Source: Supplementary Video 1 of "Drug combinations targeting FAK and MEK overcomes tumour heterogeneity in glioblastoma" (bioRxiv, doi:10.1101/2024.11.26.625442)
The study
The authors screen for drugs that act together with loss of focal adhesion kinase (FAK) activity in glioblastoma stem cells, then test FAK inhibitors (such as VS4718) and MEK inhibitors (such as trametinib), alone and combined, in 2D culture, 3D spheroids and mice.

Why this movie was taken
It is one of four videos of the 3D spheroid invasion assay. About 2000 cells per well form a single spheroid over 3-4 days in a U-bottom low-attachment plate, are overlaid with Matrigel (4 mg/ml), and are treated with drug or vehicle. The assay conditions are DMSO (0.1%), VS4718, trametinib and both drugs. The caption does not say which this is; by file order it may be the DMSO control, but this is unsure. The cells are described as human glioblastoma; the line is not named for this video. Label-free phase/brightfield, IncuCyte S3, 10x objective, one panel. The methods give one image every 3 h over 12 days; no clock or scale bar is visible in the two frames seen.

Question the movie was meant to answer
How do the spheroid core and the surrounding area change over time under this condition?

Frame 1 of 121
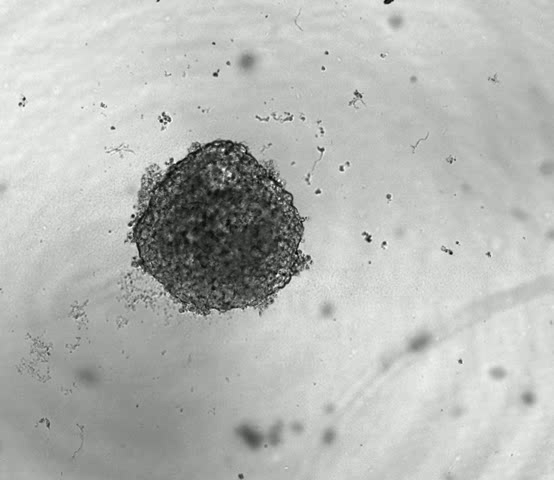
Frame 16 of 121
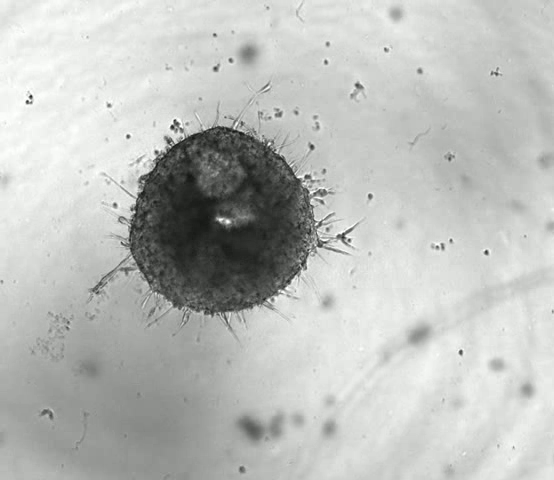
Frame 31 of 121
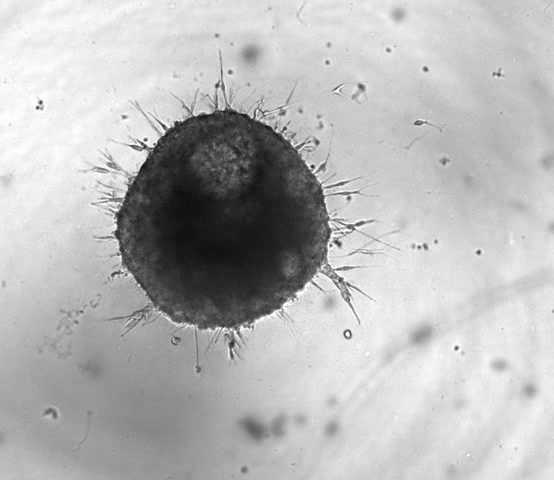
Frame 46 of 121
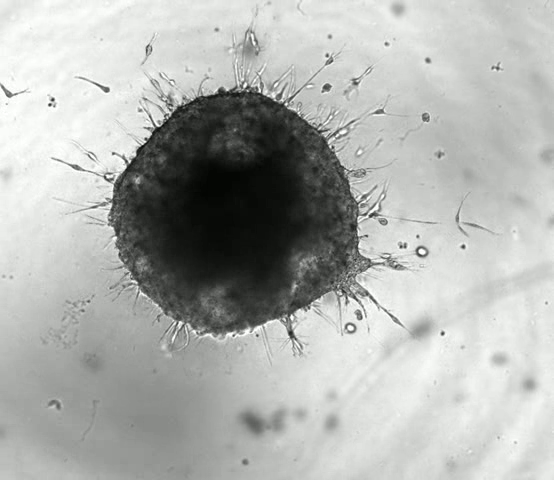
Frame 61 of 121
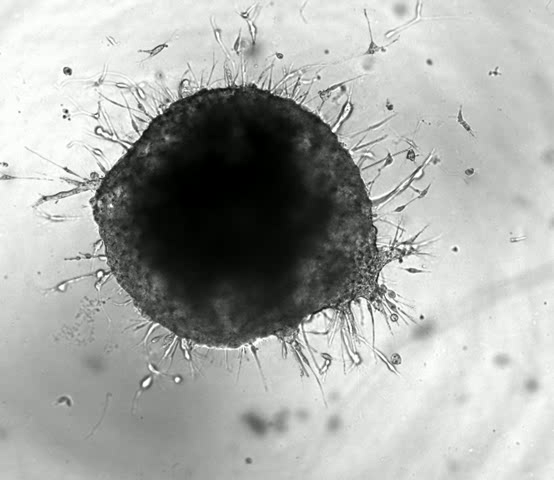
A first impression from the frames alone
Gel-embedded debris is drawn toward the spheroid, starting when the first processes appear. Seen: an isolated round body beyond the cone flank holds its place in frames 1, 4 and 7, then shifts steadily toward the spheroid from about frame 11, slowing by about frames 24-31. Over that time the rim itself advances outward. A nearer row of dark bodies also moves in and meets the processes by about frames 14-18, and a farther row drifts in less. A small clump beyond the upper opposite flank and the granular patch beyond its lower part also appear to move inward. A blurred, out-of-plane mark keeps nearly the same position across the frame, so camera drift does not explain the motion. Growth alone would push gel outward. Inference: rim cells pull on the Matrigel through their new adhesions, so debris serves as a free displacement marker, and traction begins with protrusion. The notes treated these bodies as static leftovers. Traction around invading spheroids is known from other gels; here it could give a label-free readout of FAK-dependent force across the four conditions.

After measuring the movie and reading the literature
Brain tumour spheroid pulls in its gel
Specks trapped in the gel around one growing brain tumour spheroid move toward it while its edge grows outward; in the single movie of each drug condition this came later with a MEK inhibitor or with both drugs, and was weaker and confined to near the rim with a FAK inhibitor alone.

Around the vehicle-treated spheroid, specks in the Matrigel are drawn inward while the spheroid grows toward them. Of 17 gel-coupled bodies within 140 px of the rim, 13 moved in by more than 5 px after frame 6; 4 did not. After registration on blurred out-of-plane marks, the isolated body on the cone flank stays within 2 px until frame 7, then moves 44 px by frame 31, slowing after frame 24. More distant bodies move less. The rim advances from 86 to 109 px. Specks above and to the upper right hardly move, so the motion is sectoral. A magnification step explains only 1-2 px. The observation is confirmed.

What was not tested: force, release of the gel, a cell-free gel, or replicate wells. Traction by the rim cells is therefore an inference, though the best one.

One part of the interpretation fails. Inward motion does not begin with the first processes. In all four movies the gel shifts bodily and closes in by 2-7 px during frames 1-6, before clear spikes. Settling or compaction would do this. A larger phase starts on the cone flank at frames 9-11, as spikes appear there.

Figure 6 identifies the movies as DMSO, VS4718, trametinib and combination. Over frames 6-31, fitted inward motion was 19.3, 2.1, 10.6 and 6.3 px respectively; bodies moving over 5 px were 13 of 17, 4 of 14, 14 of 14 and 12 of 19. Later onset went with later rise of fine processes. With VS4718, bodies 80-160 px from the rim drifted outward, as growth without pulling would give.

Several measurements speak against a clean FAK effect. Near the rim, VS4718 bodies still came in 5.6 px, close to DMSO's 6.6 among survivors. In frames 6-16 VS4718 moved in more than trametinib or combination. The combination, which contains VS4718, pulled 18.2 px by frame 46. VS4718 also had few protrusions, so force and protrusion number cannot be separated. Each condition is one well.

The source passages and Fig 6 report invasive area and core size, not gel motion. The phenomenon is known: breast cancer spheroids in basement membrane extract pull in granules, sector by sector with protrusions; glioblastoma spheroids pull collagen, even before migration; FAK kinase-dead fibroblasts cannot contract matrix. Left as new is a preliminary drug comparison in glioblastoma. Tracking debris in the authors' replicate wells would settle whether it repeats.

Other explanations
- Camera drift or scale change: excluded for the main effect. Marks registered; the scale step gives 1-2 px. Under 1%.
- Debris sliding down the U-bottom, or gel settling: bulk shifts up to 11 px with convergence at frames 1-6 in all four movies, so it probably explains much of the early phase. The later phase differs in onset between wells and by sector within one well. About 10% as main cause after frame 6; a cell-free gel would decide and was not filmed.
- Elastocapillary pull or spheroid compaction (PMC11069407): fits frames 1-6, when the radius falls slightly. It may also add to the later phase, since that paper saw inward gel motion around expanding spheroids. About 30% as contributor to the early phase, 8% as main cause later.
- Bodies are migrating cells: neighbours move coherently and motion decays with distance. About 2%, though single cells may be mixed in.
- The difference between conditions is well-to-well variation in debris height, position or gel attachment: not excluded, one well each. The 14 VS4718 bodies counted had moved in frames 1-6, so they are not fixed to the plate. About 45%.

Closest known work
Nearest, PMC13768457 (opened by passages): MDA-MB-231 spheroids in basement membrane extract; matrix granules tracked without label move centripetally, earlier where protrusions appear earlier, static elsewhere. Same observation and sector rule. Differs: breast cells, collagen-containing invasion matrix, no drug comparison in the passages read. What is left as new is only the FAK/MEK comparison in glioblastoma, at one well per condition.
- PMC7192581 (opened): U87 and A172 glioblastoma spheroids pull collagen inward, beads tracked in brightfield, angular variation measured. Differs: collagen, added beads, hours not days.
- PMC11069407 (opened): GL261 glioma spheroids contract collagen before cells migrate, even while expanding. Same as our early phase in outline. Differs: collagen, SPAK inhibitor.
- PMC5311912 (opened): FAK kinase-dead fibroblasts cannot contract 3D matrix; predicts weaker pull with VS4718. Differs: single fibroblasts, collagen, genetic.
- PMC12914736 (review, opened): matrix deformation is an established spheroid readout.
- PMC4791242 (abstract only): fibrosarcoma spheroids contract collagen before invasion.

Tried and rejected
- First automatic tracker lost many bodies in movies 2-4 at the frame 1-2 jump and mixed static features with gel bodies. Its pooled medians were small (main, 180-330 px from centre: under about 1 px). Replaced by a wider first search and a gel-coupled class defined by motion in frames 1-6. That class was chosen after seeing the tracks.
- In movie 3 the class leaks: its static bodies moved in 4.2 px by frame 31 and 28.5 by frame 61 (4 bodies).
- Segmentation failed at main frame 21 (R=131); not used.
- Drift in movies 2-4 was fitted, not mark-based; in main the fit agreed with marks within 1.3 px per axis. Pair distances need no drift correction.
- Rank test on bodies: main vs VS4718 p=0.0007, vs trametinib 0.80 (no difference by frame 31), vs combination 0.053. Bodies in one well are not independent, so none is proof.
- Main at frame 46 rests on 4 tracks and its fit is unstable [23.9, 230.9]; not used.
- Not run: cell-free gel, replicates, release test (no data).

